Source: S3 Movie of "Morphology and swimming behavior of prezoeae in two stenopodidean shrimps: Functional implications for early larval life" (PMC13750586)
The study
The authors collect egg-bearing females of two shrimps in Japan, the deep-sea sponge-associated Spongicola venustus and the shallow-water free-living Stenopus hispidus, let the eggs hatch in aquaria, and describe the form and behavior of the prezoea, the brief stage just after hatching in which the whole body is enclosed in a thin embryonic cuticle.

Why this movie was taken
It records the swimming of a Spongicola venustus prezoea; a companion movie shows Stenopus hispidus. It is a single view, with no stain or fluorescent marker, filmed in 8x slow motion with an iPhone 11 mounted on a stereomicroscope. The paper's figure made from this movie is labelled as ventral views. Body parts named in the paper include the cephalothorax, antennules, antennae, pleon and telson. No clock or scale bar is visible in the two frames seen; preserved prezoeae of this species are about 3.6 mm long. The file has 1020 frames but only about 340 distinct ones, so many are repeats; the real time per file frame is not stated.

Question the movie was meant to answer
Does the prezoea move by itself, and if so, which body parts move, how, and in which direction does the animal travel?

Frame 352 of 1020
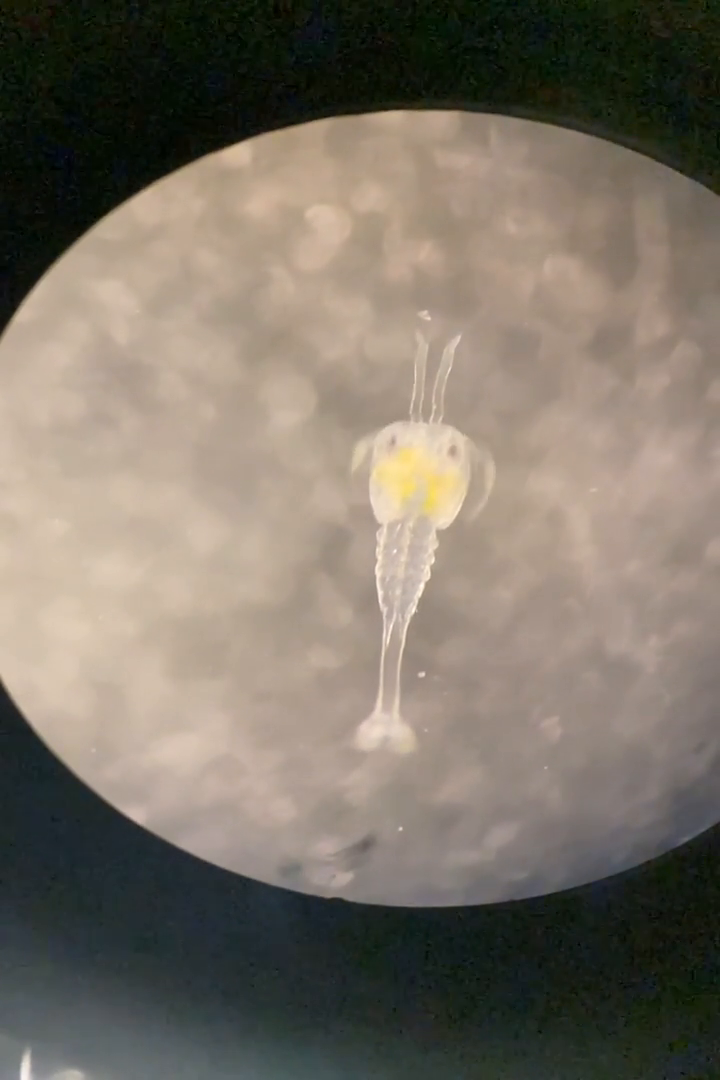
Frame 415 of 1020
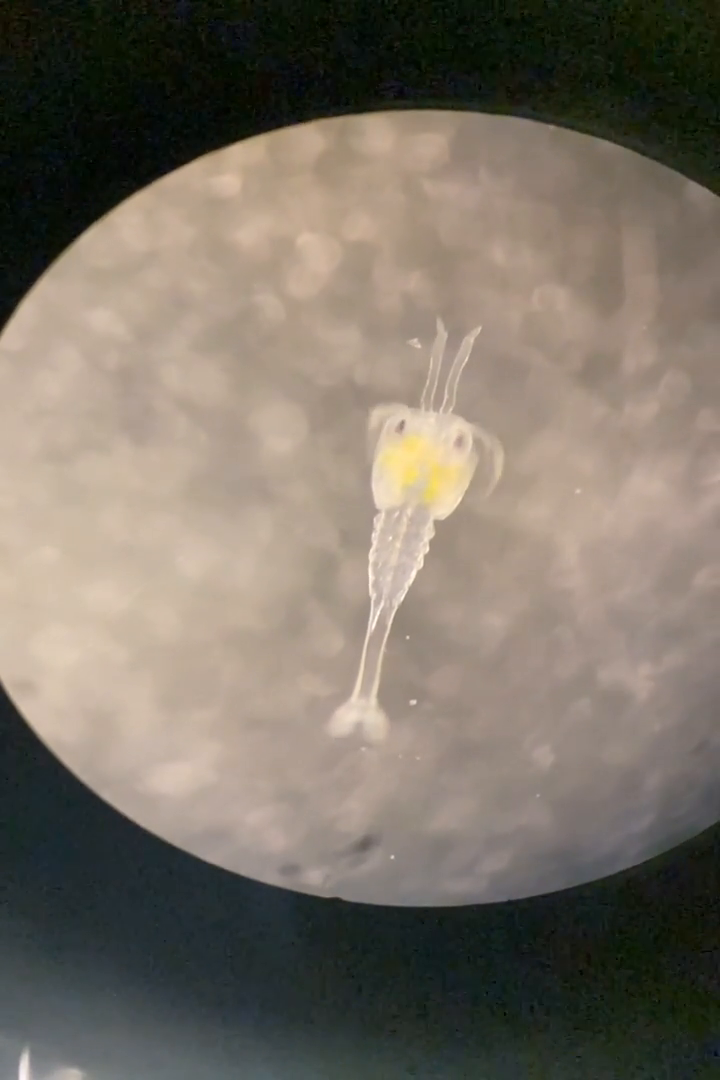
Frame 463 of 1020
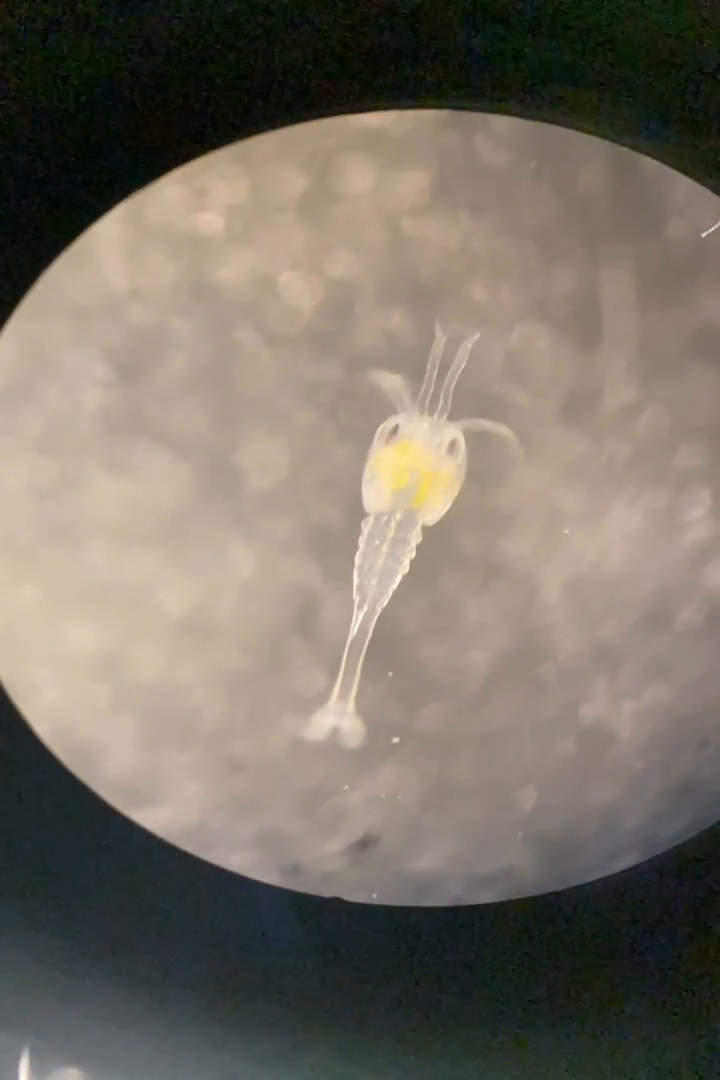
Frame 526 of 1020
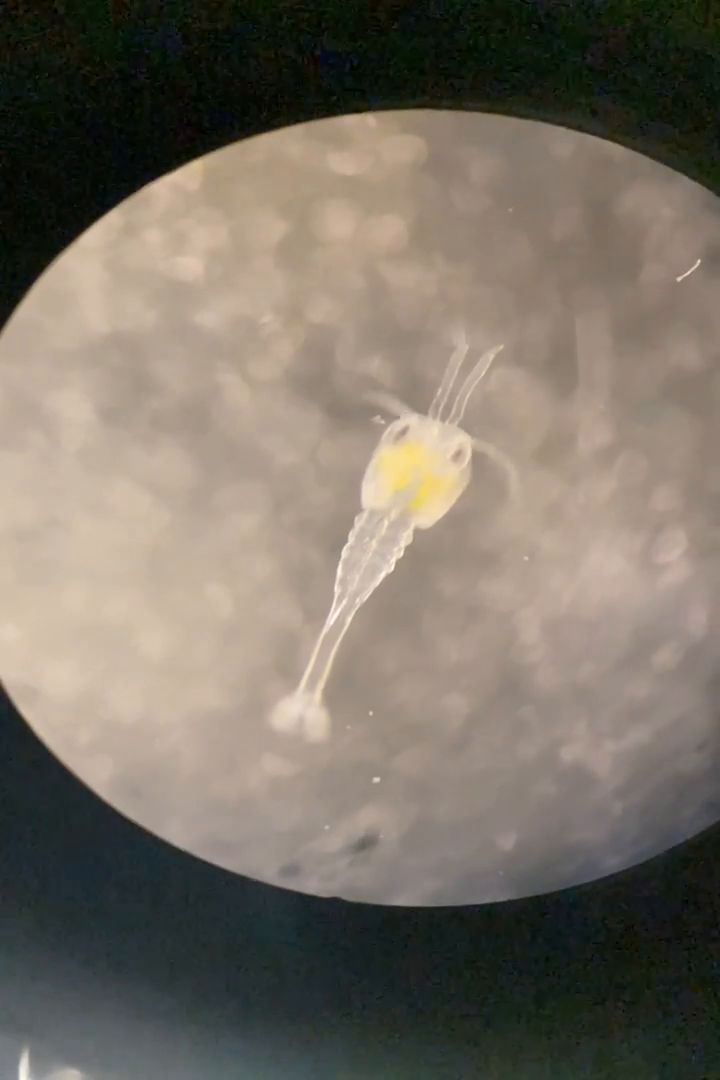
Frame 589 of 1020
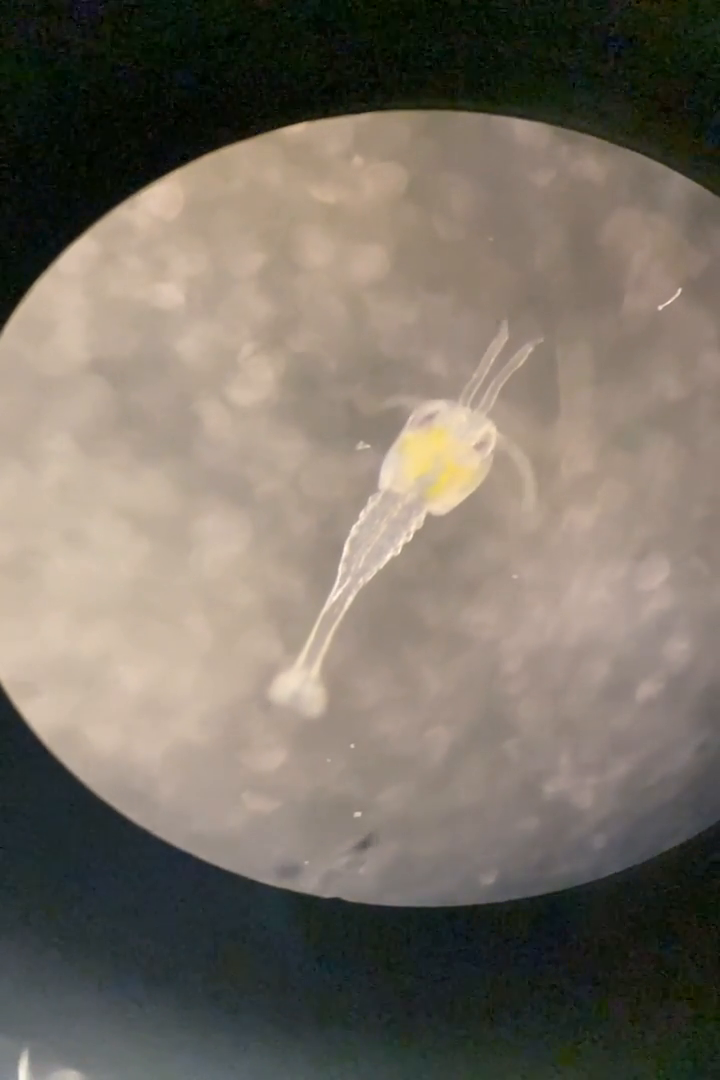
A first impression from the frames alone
Antennal mismatch flips with turn direction: the antenna outside the current turn lags or reaches further in both turns. During the first turn the antenna outside the turn is still outstretched or forward when its partner is already curved back (349, 407; similarly 320, 378). During the reverse turn the relation is mirrored: the antenna now outside the turn is outstretched while the other is already curved back (925, 967; similarly at forward reach in 790 and 811). The notes treat these as separate asymmetries. Together they fit one steering rule: the outside antenna strokes later or through a longer arc. That would suggest left-right control of antennal motor output before the larva leaves its embryonic cuticle. Body roll also changes and could create part of the mirror pattern by foreshortening, and the phase difference is judged by eye from few images per beat.

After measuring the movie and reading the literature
Uneven antennae do not follow the proposed steering rule
In one newly hatched shrimp larava filmed from one side, the two swimming antennae beat once each per cycle through two opposite turns, and the left-right differences do not follow a rule in which the outside antenna strokes later or further in both turns; the animal's changing tilt probably explains much of the difference.

The test this claim needs first, 3D base angles of both antennae from two cameras, cannot be run on this movie. What follows concerns one prezoea, one view and two turns.

The first reader proposed that the antenna outside the turn strokes later or further, and that this flips when the turn reverses. The turns are real. Heading is steady for 200 frames, rotates clockwise at about 2 degrees per beat, pauses, then rotates back at 5-6 degrees per beat. Each antenna makes 50 forward strokes.

Some posture differences are real: the outside antenna is further forward at 321 and 379, and shapes differ by eye at 613 and 925. By tracked angle only 2 of the 8 named frames fit; 4 do not and 2 are occluded.

The rule fails on timing in turn 1. The outside antenna leads, in 20 of 20 forward extremes and 18 of 20 mid power strokes, by about one file frame or 5% of a beat; back extremes coincide. The power-stroke sign holds in 24 of 24 tracker settings. In turn 2 the sign depends on the settings. Arc does not flip either: the left antenna sweeps the larger projected arc in 4 of 4 epochs, most of all on the plateau without turning.

Body attitude changes over the movie: projected eye spacing shrinks from about 58 to 45 pixels and one eye reaches the outline. The right antenna's mean angle follows eye spacing (r = 0.84) and turn rate adds little. In turn 2 the head partly hides the left antenna, leaving its partner looking alone and outstretched. In Stenopus, by eye, postures are unequal at frames 297-305 with heading flat. I infer that attitude and occlusion produce much of the mirror pattern.

Several measurements go against this. Left-right phase loads on turn rate (-0.83) and not on eye spacing (+0.19), and the arc difference loads on turn rate (+1.05) once eye spacing is included. Phase also correlates with turn rate across windows (r = -0.64), in the direction opposite to the claimed lag. The predictors are entangled, windows overlap and turn 2 is poorly tracked, so a small steering component is neither shown nor excluded.

The passages of the paper I read do not report this. They credit orientation changes to pleonal flexions, and the Fig 6 diagrams are drawn symmetric from the right antenna. Turning by unequal strokes is already reported in copepod nauplii (PMC3480368). A proven case here would extend that known kind to a decapod prezoea.

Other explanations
1. Claimed rule, outside antenna later or longer in both turns (about 8%). For: larger projected outside arc in turn 1; the outside antenna further forward at 321 and 379; arc difference loads on turn rate after eye spacing. Against: the outside antenna leads in turn 1 (20 of 20 forward extremes); the left arc is larger in 4 of 4 epochs and so does not flip; largest without turning.
2. The opposite timing rule, outside antenna leads by about 5% of a beat (about 17%). For: turn 1 in 24 of 24 settings; near 0 when straight; default power stroke flips in turn 2 (-0.92, 10 of 11; r = 0.61 with turn rate); phase loads on turn, not eye spacing. Against: turn 2 changes sign with settings; recovery in turn 2 is +0.70, not mirrored; back extremes coincide in turn 1; plateau back extreme -1.61 without turning; waveform distortion by projection not excluded.
3. Fixed left-right difference of this animal (about 10%). For: L exceeds R in arc even when straight (70 against 52). Against: the difference grows with time and attitude.
4. Turning by pleon flexion or water flow, antennae incidental (about 5% as the sole account; compatible with the best explanation). For: the paper credits rapid pleonal flexions with changes in orientation. Against: heading changes gradually over about 20 and 11 beats. Neither flow nor pleon flexion was measured.

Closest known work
PMC3480368, opened by keyword passages, is the nearest. T. longicornis and O. davisae nauplii turn by a backward stroke on one side with countermovement on the other; A. tonsa reorients during the jump by slightly asymmetric strokes. Same: crustacean larvae rowing with cephalic appendages and turning by left-right stroke differences. Differs: copepod nauplii, jumps, not a decapod prezoea. Left as new if proven: only the same kind of steering in a decapod prezoea; this movie does not prove it.
PMC8268059, PMC11567967, PMC7671147 and PMC10697607: search abstracts only, not opened.
PMC13750586 (source, opened): antennal rowing, no steering analysis found.

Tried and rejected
First heading and mask script gave no output; redone. Yolk-based heading had jumps and was replaced by registration. Antennule spacing as a roll measure failed: peaks jumped between edges of one antennule. Eye spacing was used instead, copied from the a check table into; it is a rough measure and the right-eye position may be biased. Left-antenna angles around 755-870 are occluded and not trusted. Repeated frames: no zero-difference steps between kept frames, but only every second file frame was available, the background notes give about 340 distinct images, and lags near 1 file frame are interpolated. Beats within a turn are not independent. S4 antennal angles were not tracked; S4 was judged by eye.

